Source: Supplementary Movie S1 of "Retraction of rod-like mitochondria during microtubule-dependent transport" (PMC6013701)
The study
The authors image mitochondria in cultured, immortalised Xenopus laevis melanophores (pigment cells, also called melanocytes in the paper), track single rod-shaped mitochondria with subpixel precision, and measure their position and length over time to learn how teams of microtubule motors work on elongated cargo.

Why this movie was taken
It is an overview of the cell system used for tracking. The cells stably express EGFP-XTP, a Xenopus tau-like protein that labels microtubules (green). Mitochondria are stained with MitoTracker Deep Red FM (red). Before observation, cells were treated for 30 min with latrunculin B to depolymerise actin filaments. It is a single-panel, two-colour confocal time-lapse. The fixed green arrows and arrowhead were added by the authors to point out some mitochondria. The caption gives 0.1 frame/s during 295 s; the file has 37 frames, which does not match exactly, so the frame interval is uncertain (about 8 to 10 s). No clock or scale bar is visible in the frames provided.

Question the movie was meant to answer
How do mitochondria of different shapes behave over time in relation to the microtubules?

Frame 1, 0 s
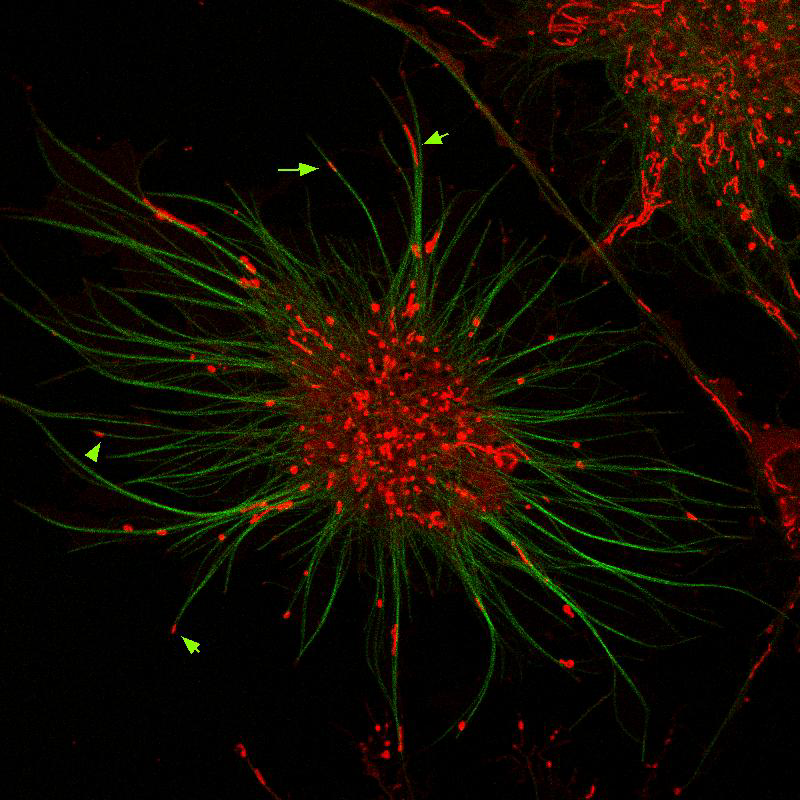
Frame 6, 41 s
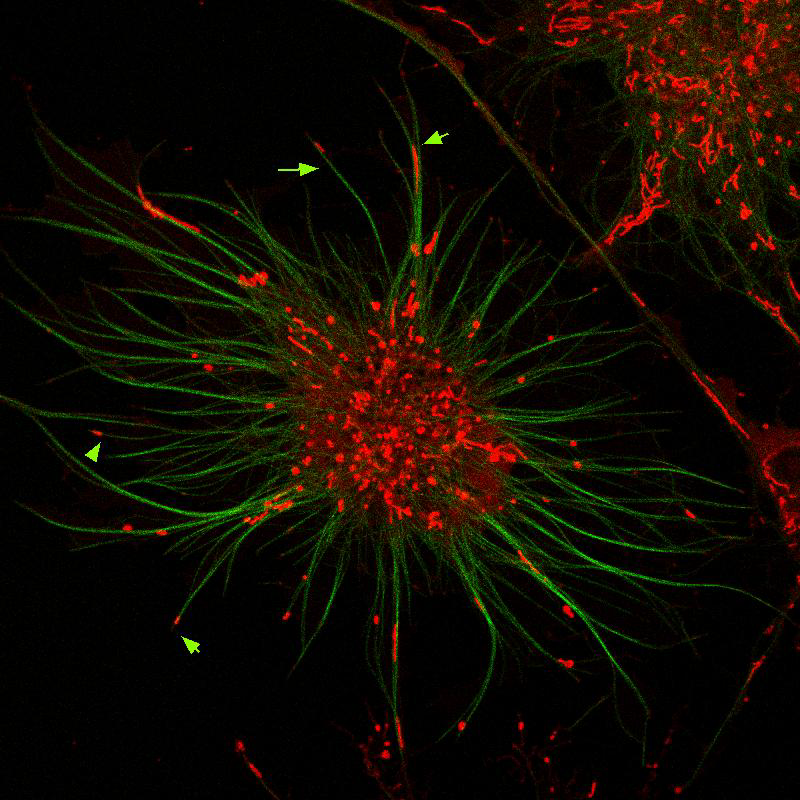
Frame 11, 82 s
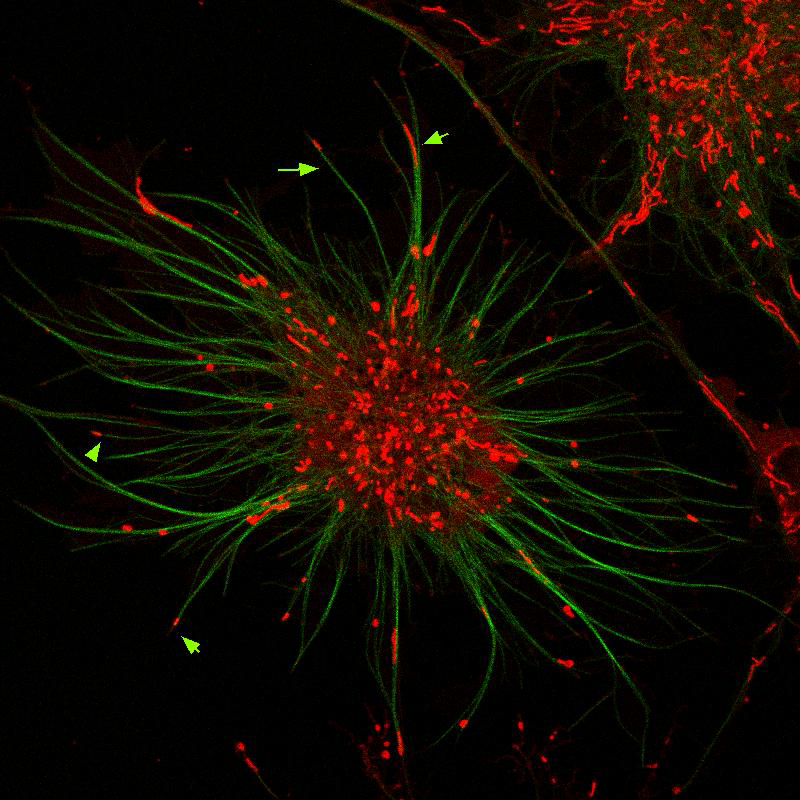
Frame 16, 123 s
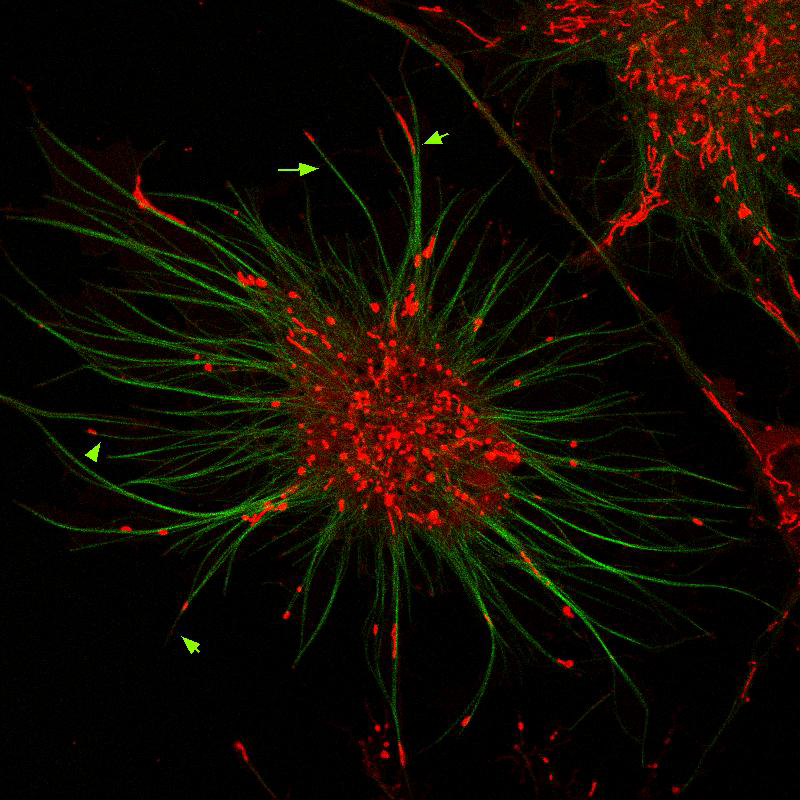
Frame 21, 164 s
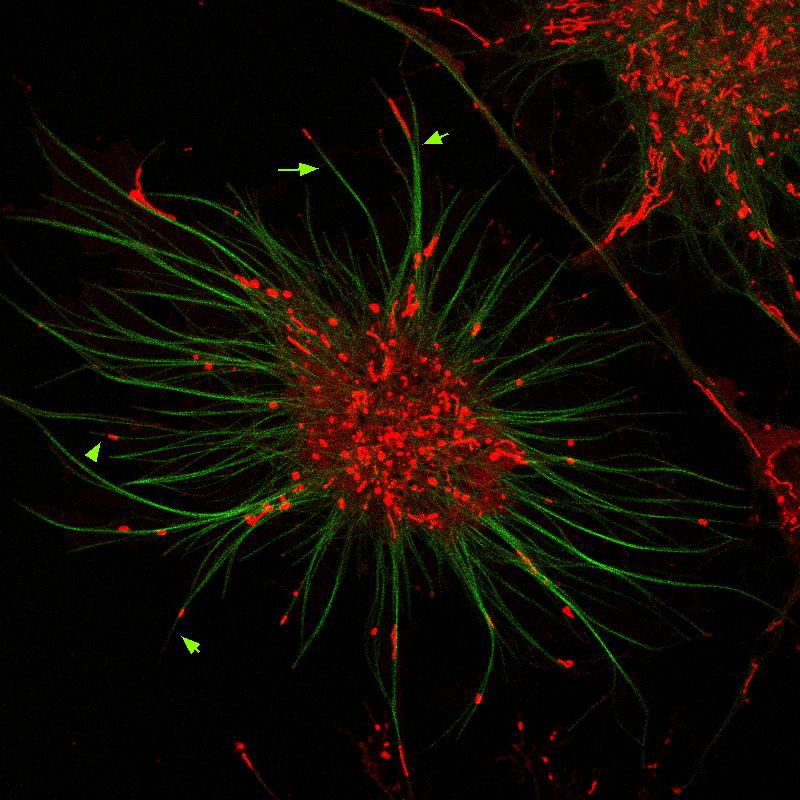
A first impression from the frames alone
A motor-driven mitochondrion crumples into a lasting knot at a microtubule fork instead of sliding through. Seen: the leading end turns onto a diverging fibre by about 82 s. The rear keeps advancing while the tip hardly moves, and the body shortens and thickens into a knot by about 164 s. A brief tip extension near 246 s is undone by 287 s and the knot persists to the end. The earlier notes found little change in total MitoTracker signal during shortening, which argues against simple loss from focus. Inference: outward motors at the rear push against a held front, so force along one organelle becomes compression. The fork may act as a trap. The knot does not spring back within about two minutes, so the load is either sustained or the organelle has remodelled, for example by folding and self-fusion.

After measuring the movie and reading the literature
A moving mitochondrion doubles up at a fork
In one mitochondrion, a thick lump that was there from the start moved toward the cell edge and stopped where microtubule bundles part, while the tail kept coming and the part ahead of the lump became about twice as thick and bright.

This is one event in one mitochondrion, in one cell and one movie. The tests that would settle its cause (z-stacks, a marker that tells one organelle from two, acute motor inhibition) cannot be run here.

Mitochondria in these pigment cells travel along microtubule bundles that fan out to the cell edge. The paper finds that rods shorten when moving inward and mostly keep their length when moving outward. The question is whether one long mitochondrion crumples at a fork on its way out.

It does shorten. The front turns onto a faint curved fibre leaving the main bundle. Length along the axis goes from 72 to 82 px and then to 50-55, roughly 13, 15 and 9-10 um by my scale estimate. Red signal is kept (83.2k before and 81.9k after) and drift is negligible, so loss from focus does not explain it.

The knot, however, was not made at the fork. A bulge of about twice the rod's density is present in frame 1 and in Figure 1A. It travels with the rear for 23 frames and stops at the fork. The main shortening follows: within about 50 s the strand behind it falls from 44 to 25 px while keeping its density. About three quarters of the signal that leaves the rear appears ahead of the bulge. The front arm doubles in signal, and its profile fits two copies of the earlier single strand, 3.3 px apart, better than one swollen tube. That fit assumes unchanged dye density, and 8% of late pixels are saturated.

Two strands side by side is therefore the best reading, but an inference. They may be one folded mitochondrion, a ring or branch whose junction slides, or two unfused mitochondria sliding past each other. The last, about 30%, fits the profile equally well. Force and motors are untested; worm work placing kinesin-1 at the leading end counts against assuming a rear push.

Other evidence limits the claim. The plain rod at the top passes a fork and returns at 46-51 px, so a fork alone is not enough. None of four other clean long rods shortened, but only that one was at a fork. The front arm also thickened briefly earlier. The final shape is seen for only about 70 s, and the rear slips back in the last frame, so permanence is not shown.

The paper counts outward shortening but does not describe bulges jamming or doubling. Ten title-and-abstract searches found no such report. I call it a new case of a known kind, with the folding version about one in four.

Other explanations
1. Two separate mitochondria sliding past each other (about 30%). For: rear rod plus bulge moves as one unit of nearly constant length while the front arm stalls; overlap gives near 2x and fits the two-strand profile equally well. Against: continuous in 37 of 37 frames, no second end resolved. Not excluded.
2. Ring or branch whose junction slides, lengthening the two-strand part (about 20%, included in the 55% above). For: frame-1 bulge about 2x rod density; the paper shows a rod with a ring. Against: no hole resolved here.
3. Local swelling or matrix flow into a fatter tube (about 10%). For: at about 0.18 um/px no gap between strands is visible. Against: the swollen-tube fit is worse, though it assumed fixed dye density, and the rear keeps its calibre.
4. Tilt out of plane (about 4%). Against: in-plane width rises (FWHM 4.1 to 6.2 px) at constant total.
5. A mitochondrion joining from outside (<1%). Against: no object arrives and total does not rise in frames 23-29.
6. Drift, bleaching or spliced frames (<1%).

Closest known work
Nearest, PMC6013701 (opened, source): same cells; rear outruns front and the mitochondrion shortens, mostly inward, 10% of outward runs. Left as new: one outward event where a pre-existing bulge stops at a fork and material is displaced past it into a doubled front arm.
PMC10008531 (opened, passages): same cell line; elongated, forked and ringed mitochondria, cytoskeletal bending, longer after latrunculin B. Differs: population shape statistics; no jam or folding in the passages read.
PMC10369933 (opened, passages): kinesin-1 and RIC-7 at the leading end of outward-moving mitochondria in worm axons. Counts against assuming a rear push; no folding in the passages read.
PMC10011603 (not opened, abstract opening only): TRAK adaptors with both motors; no shape change mentioned.
Ten searches gave no report of this; they match titles and abstracts only. Ring formation and stopping at axon branch points are recalled leads, not tested.

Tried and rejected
The first crop cut off the front arm and made signal seem to fall; redone on the full organelle. Path-based width depends on arm position, so doubling was rechecked with fixed horizontal profiles (4 to 7 px, integral 820-840 to 1460-1517) and aligned rows (area 804 to 1658, extrapolated by a Gaussian fit whose rms was 9.6). Zone masses around a moving knot peak left about 7k of rear loss unplaced; fixed zones closed the budget within 2%. Automated tracks of crowded mitochondria merged or were lost, so no rate of shortening away from forks is claimed. The short bulbed-rod seed failed. No hole in the frame-1 bulge was resolved and the bundle-position check failed.

